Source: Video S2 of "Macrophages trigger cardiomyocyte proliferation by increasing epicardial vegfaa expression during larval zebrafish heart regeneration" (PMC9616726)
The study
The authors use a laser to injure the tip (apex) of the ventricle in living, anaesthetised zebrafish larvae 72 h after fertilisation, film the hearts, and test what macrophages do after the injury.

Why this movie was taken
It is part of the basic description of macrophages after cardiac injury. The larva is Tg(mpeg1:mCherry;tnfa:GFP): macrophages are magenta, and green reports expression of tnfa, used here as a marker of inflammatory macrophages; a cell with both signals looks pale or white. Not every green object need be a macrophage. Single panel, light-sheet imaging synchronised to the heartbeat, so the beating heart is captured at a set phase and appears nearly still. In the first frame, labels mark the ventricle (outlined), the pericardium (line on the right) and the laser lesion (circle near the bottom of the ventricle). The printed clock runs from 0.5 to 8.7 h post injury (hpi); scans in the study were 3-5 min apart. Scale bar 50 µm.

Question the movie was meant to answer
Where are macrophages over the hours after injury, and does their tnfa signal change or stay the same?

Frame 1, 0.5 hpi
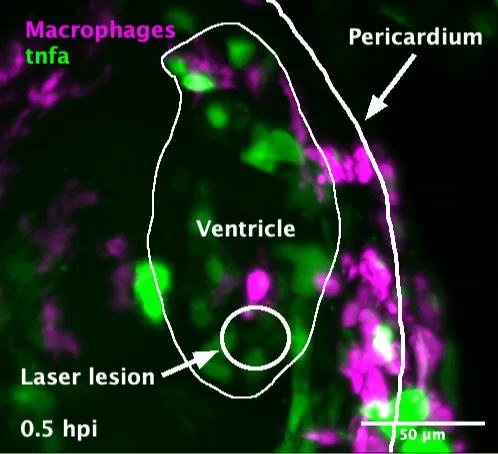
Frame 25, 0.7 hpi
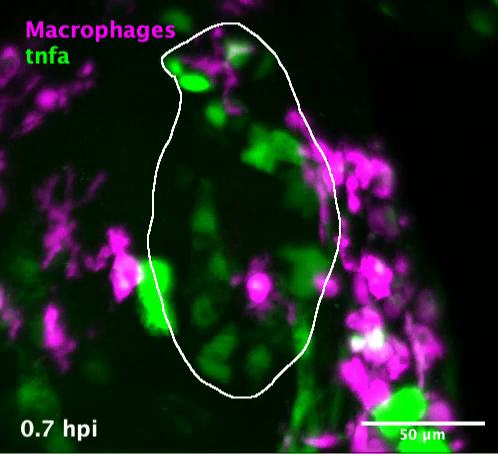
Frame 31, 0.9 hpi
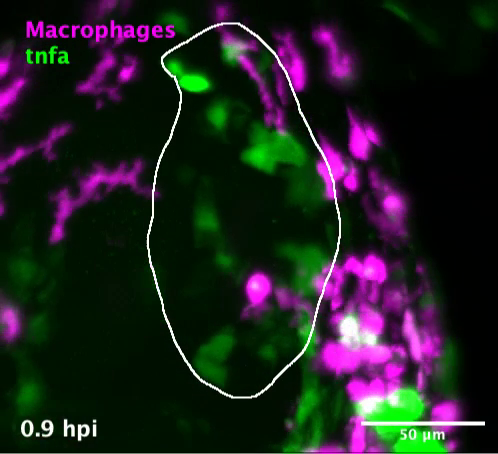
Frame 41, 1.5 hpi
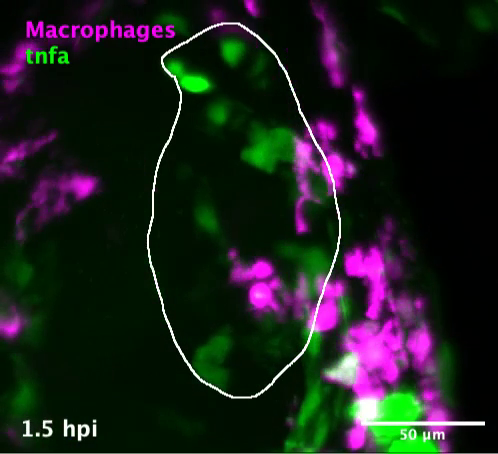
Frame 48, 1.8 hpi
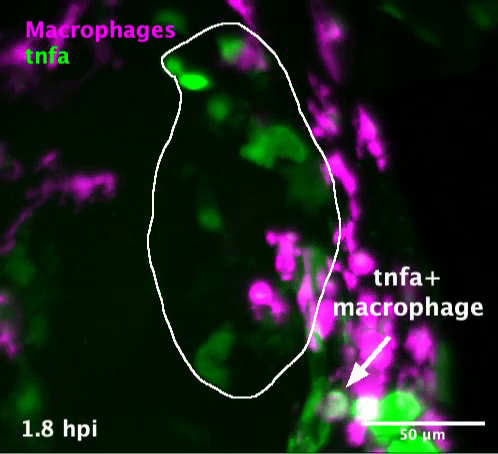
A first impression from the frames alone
A macrophage already at the heart surface turns on the tnfa reporter in place and keeps it. Seen: the cell is mCherry-positive without clear GFP at 0.5 hpi, stays within a few micrometres of one place, shows weak GFP from about 1.7 hpi and a distinct signal by 3.0-3.4 hpi. Its GFP rises again near 5.5 hpi, approaches mCherry by about 7.1 hpi and persists to 8.7 hpi. Established: GFP needs time to be made and mature, so transcription should begin before visible signal. Inference: a local macrophage is converted rather than replaced by an incoming tnfa-positive cell, and conversion is slow and perhaps two-stepped. The GFP-only tissue next to it and one larva limit certainty.

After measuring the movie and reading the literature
Macrophage at injured heart turns on inflammatory reporter
One small round immune cell that seems to sit at the injured fish heart's edge from the first frame switches on an inflammation reporter about three hours after injury and keeps it, which is the very cell and event the authors already mark and publish.

Limits first: this is one cell in one larva, seen as scaled projections. There is no frame before injury, no uninjured movie and no second movie with this reporter, so neither repetition nor residence before injury can be tested.

The reader's cell is real, and so is its change. A round mCherry-positive macrophage sits at the ventricle's edge beside the apex in the first image, and one is there at the end, about 7 µm away. The first 22 frames are one frozen picture. The cell can be followed by eye except when crawling macrophages merge with it at about 2.2-2.4 hpi and partly near 3.0 hpi. A round body reappears in the same place, still without green, so continuity is inferred, not shown.

Green in the cell is at baseline until about 2.8 hpi, roughly triples by 3.5-4.3 hpi and creeps up to about 8 hpi. Macrophages at the apex with as much or more red stay low until about 7.6 hpi. They too rise after 7.8 hpi, when the tnfa-positive neighbour joins them. Pericardial macrophages as a group do not brighten, and the green tissue beside the cell fades. Bleed-through, gain change and tissue spill therefore do not explain the rise at 3 hpi.

What triggers it is open. Green first appears as a small spot, and the reporter makes membrane-bound GFP, so this may be internal membrane or swallowed material. The bright tnfa-positive neighbour is 18-32 µm away at 3.0-3.6 hpi and arrives only at 3.8-3.9 hpi, so it did not start the change by touch. Another, weakly tinted macrophage does touch the cell before and at onset; its green is no more than bleed-through could give, but its influence is not excluded.

Two details of the first reading fail: the weak green at 1.7 hpi is no stronger in mean than at 0.5 hpi, and the second step near 5.5 hpi follows a dip caused, or at least accompanied, by overlapping cells. Near-equality with mCherry depends on display scaling and a late fall in red.

The central result is published. The paper marks this cell in Figure 1H and states that macrophages convert in situ after reaching the ventricle. Onset matches the original reporter study, where tail-wound macrophages begin to show GFP from 3 h. What remains is small: the paper says 'recruited', whereas a cell is already there at 0.5 hpi, which does not separate a resident from an early arrival from the pericardium. This is an ordinary, correctly seen, already reported event.

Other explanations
1. Cell swapped during the overlap at 2.2-2.4 hpi (about 12%): for, it is merged in frames 56-60, red is lower afterwards and the rise follows within half an hour; against, a round body reappears at the same spot (330,285 vs 331,287) with green at baseline (41), so even a replacement would have been tnfa-negative and turned on there.
2. Projection of GFP-only tissue or an overlying green cell (about 4%): for, a GFP+ sheet adjoins it and only scaled projections exist; against, the sheet dims while the cell brightens and the green body moves with the red one to frame 186.
3. GFP taken up from debris or another cell (about 4%): for, green is first a small spot inside the cell at about 2.9-3.7 hpi, the reporter GFP is membrane-bound, macrophages here ingest debris and a pale macrophage touches it at onset; against, green then fills the cell and persists. The bright tnfa+ neighbour the movie shows below it cannot have started it: its near edge is 18-32 µm away at 3.0-3.6 hpi and within 4.5-6.5 µm of the cell centre only from 3.8-3.9 hpi. Its later contribution is not excluded; its own green falls from 207 at 4.4 to about 166-170 by 5.6-6.2 hpi.
4. Bleed-through, gain or bleaching alone: rejected to 7.6 hpi by the controls above.

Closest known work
PMC9616726 (opened, source): same cell, same event, same conclusion; calls the cells recruited and gives no trace. PMC4521581 (opened, passages): nearest outside paper and origin of the reporter; tail wound in 3 dpf larvae, macrophages recruited from 1 h, some begin tnfa:eGFP-F from 3 h; same onset, other organ. PMC7604347 (opened, passages): same injury model, 82% of heart macrophages at 2 hpi of pericardial origin; no tnfa course in passages read. PMC6550045 (opened, passages): counts tnfa:eGFP-F+ macrophages at 2 and 4 h after tail amputation. PMC10411971 (abstract only): adult resident cardiac macrophages. Left as new: only the grey-level time course of one cell and its presence in the first frame.

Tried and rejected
Weak GFP from 1.7 hpi: mean not above the 0.5 hpi level. Two-step rise: second step coincides with recovery from overlap. Start by contact with the bright tnfa+ neighbour: too far away at onset. Start without contact with any macrophage: withdrawn, because a pale macrophage touches the cell at 2.2-3.0 hpi. Flat apex control to the end: withdrawn, it rises after 7.8 hpi. Final cell being the neighbour: frames 150-177 show the neighbour leaving. Automatic segmentation not used because cells touch; track is hand-set and jitter-tested. Early 'apex' values in a check (frames 22, 40) are printed labels, not cells, and are not used.

